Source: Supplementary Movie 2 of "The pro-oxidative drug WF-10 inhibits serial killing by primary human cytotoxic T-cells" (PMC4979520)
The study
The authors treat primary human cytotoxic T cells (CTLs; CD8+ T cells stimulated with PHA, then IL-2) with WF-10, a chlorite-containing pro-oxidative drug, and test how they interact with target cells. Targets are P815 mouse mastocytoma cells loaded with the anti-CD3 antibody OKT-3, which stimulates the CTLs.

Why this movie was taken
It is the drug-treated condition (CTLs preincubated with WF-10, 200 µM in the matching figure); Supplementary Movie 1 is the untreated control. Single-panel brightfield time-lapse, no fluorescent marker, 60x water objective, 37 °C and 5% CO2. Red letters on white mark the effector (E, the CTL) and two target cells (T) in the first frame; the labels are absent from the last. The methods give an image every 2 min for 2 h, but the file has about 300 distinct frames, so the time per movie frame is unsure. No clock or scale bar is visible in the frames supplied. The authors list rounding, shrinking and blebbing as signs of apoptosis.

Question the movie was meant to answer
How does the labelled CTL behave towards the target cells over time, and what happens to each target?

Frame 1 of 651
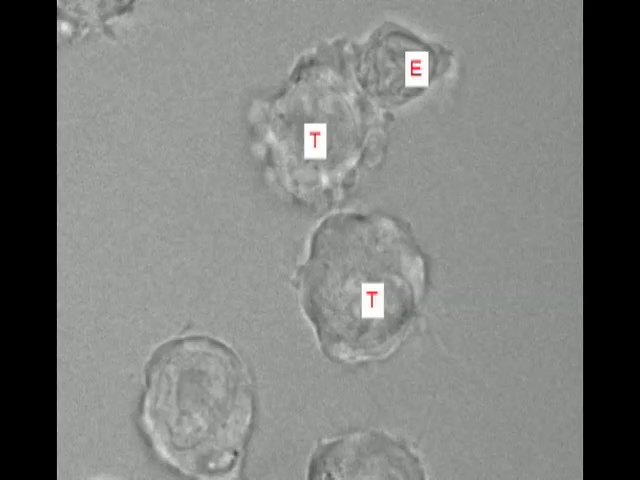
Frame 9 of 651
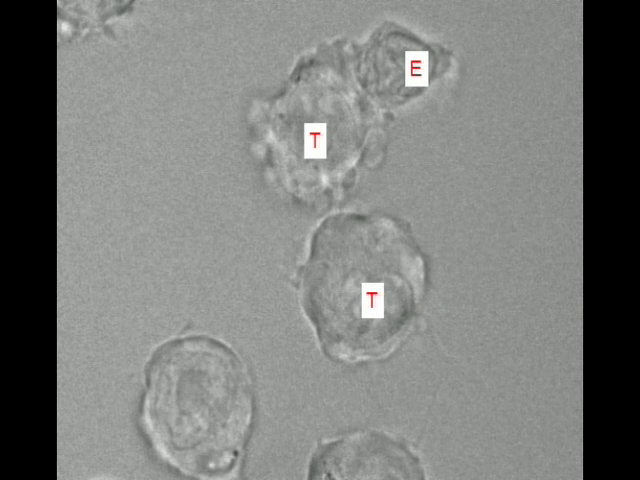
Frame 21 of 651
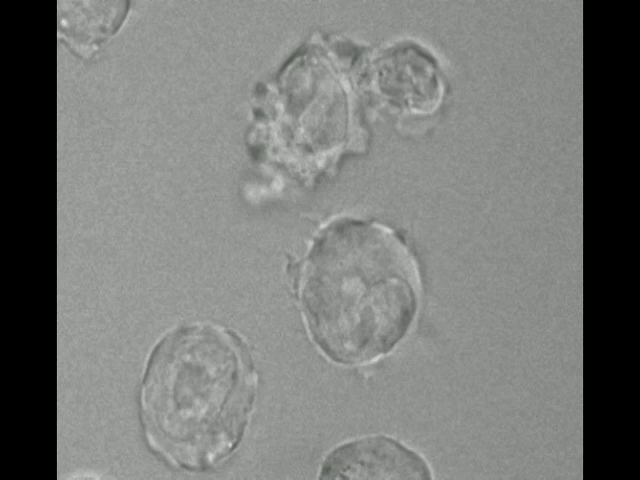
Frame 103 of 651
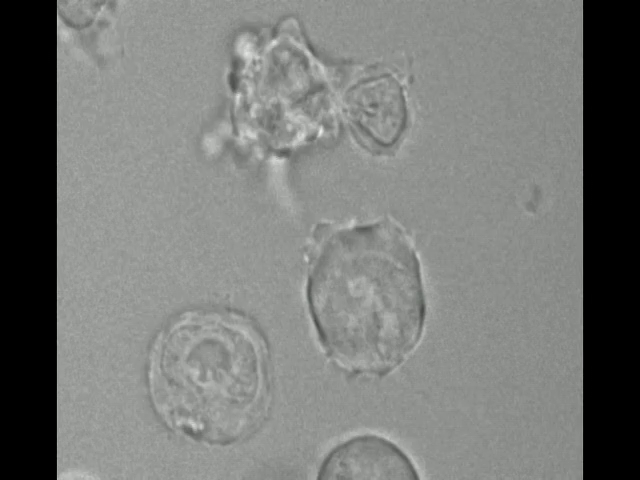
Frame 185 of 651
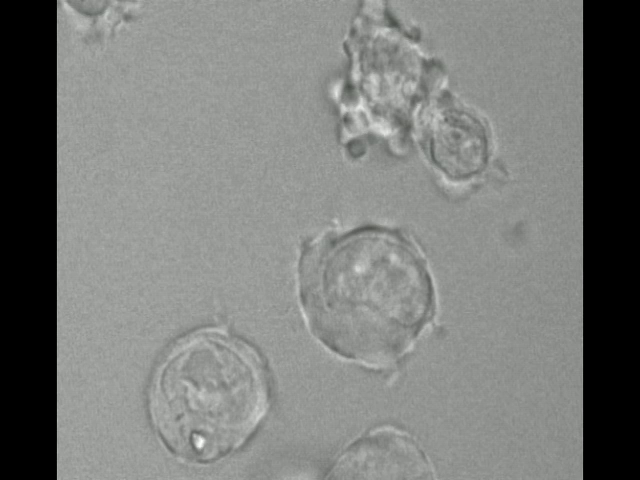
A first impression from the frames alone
The WF-10-treated CTL never releases its first target, although it moves and changes shape. Seen: the CTL is joined to the same dying target in every image supplied, while it rounds, stretches, ruffles and swings around it. Known: CTLs commonly detach from a dying target before attacking another, and in the notes' account of the untreated control the CTL later spread onto its second target. Inference: the drug may spare shape change but impair release. This is one cell, and its first target was already blebbing at the start, so it is not known when contact began.

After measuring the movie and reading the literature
Drug-treated killer T cell stays on dead target
The one labelled drug-treated killer T cell shows no visible gap from its first dying target in any of the movie's 66 distinct images, which the paper already reports; whether the drug caused this in this cell cannot be told from the movie.

A killer T cell that attacks several targets must let go of each one. The single labelled WF-10-treated CTL in this movie does not visibly do so: no gap from its first target or that target's blebs in 66 of 66 distinct images.

What could not be tested comes first. There is one treated cell, contact began before filming, and no synapse marker was imaged. Cause and mechanism are therefore untested here. My automatic gap test also failed on the control: it called every image joined, even where I see a gap.

On the treated movie the mask worked better. It found the CTL apart from target 2 in 59 of 66 images, and the CTL and corpse as one separate object in 56; in 7 it merged with target 2, and in 3 it left a small extra piece too small to be the CTL. One result goes against continuous contact: at a stricter threshold, frame 171 splits into corpse and CTL. A faint lamella is visible there, and the cells are joined before and after. A detachment shorter than about 84 s would be missed. After about frame 301 the link is mainly blebs and the CTL is mostly round.

The control is one cell too. First-target blebs stay on or beside it, but the main corpse body appears to part from it from about frame 481. This corrects my first report, which said it never let go. A second small cell had joined that corpse, so the parting may have been helped. The control CTL spreads onto target 2; the treated one comes within a few pixels at 391-431 and moves off. By Fig. 3b the movies run at about 84 and 42 s per image, which matches neither the supplement nor the Methods.

The finding is the source paper's headline. The abstract states it, Fig. 3b shows this cell, Fig. 3a and 3c give longer-lasting couples and fewer serial killers, and Figs 4-6 give LFA-1 and L-plastin data. A commentary repeats it. Since about 77% of control couples are also not serial, this one cell favours the drug only about 1.2-fold.

The observation is confirmed for one cell. 'The drug impairs release' is partly supported, by the authors' population data and hardly by the movie. Ordinary variability and passive bleb tethering remain open. Nothing about non-release is new.

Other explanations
1. Ordinary variability, about 0.3 for this cell. For: about 77% of control couples are not serial; untreated NK cells can stay attached after lysis. Against: Fig. 3a, 3c; the control CTL here appears to part from the main corpse body.
2. Passive tethering by sticky apoptotic blebs, about 0.3, can coexist with the drug effect. For: bleb-cluster link after about 301, CTL swings with the corpse; the control CTL also keeps blebs. Against: broad contact with ruffling earlier. Untested: no synapse marker.
3. Declining CTL motility or health, about 0.15. For: round and granular late. Against: small ruffles persist and the CTL does not bleb. No viability dye.
4. Control parting helped by another cell, about 0.4 as a confound of the comparison. A small unlabelled lymphocyte-like cell joins the control corpse at about frame 251, and the corpse body rounds up with it.
5. Overlap or sampling hides a brief gap, about 0.1. For: the split at 171 under a strict threshold. Against: joined at 161 and 181.

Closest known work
Nearest: PMC4979520 (opened), the source paper; same cell, same conclusion. Left as new: essentially nothing about non-release; only the frame count, the conflicting time bases and the control's retained blebs. 
PMC5059872 (opened): authors' commentary; WF10 interferes with detachment and increases dwell time; no new data. 
PMC1828617 (passages): some untreated human NK cells stay attached after lysis; other cell type, no drug. 
PMC7614748 (passages): TCR ectocytosis lets CTLs detach; a release mechanism, no WF-10. 
PMC6122987 (passages): blocking CD16 shedding prolongs NK contact; parallel case, other receptor.

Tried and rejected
Withdrawn from my first report: that the control CTL keeps hold of its target just as the treated one does. The full late sheet shows blebs kept but the main body apparently apart from about 481. Failed: automatic gap test on the control, joined in 40 of 40 and 42 of 42 at all thresholds, so not used either way. Rejected: 300-frame time base; CTL detachment at 171 as the best reading; small mask pieces at 81, 101 and 191 as the CTL. Not proved: true membrane contact with target 2 at 391-401, where merging is within halo width.

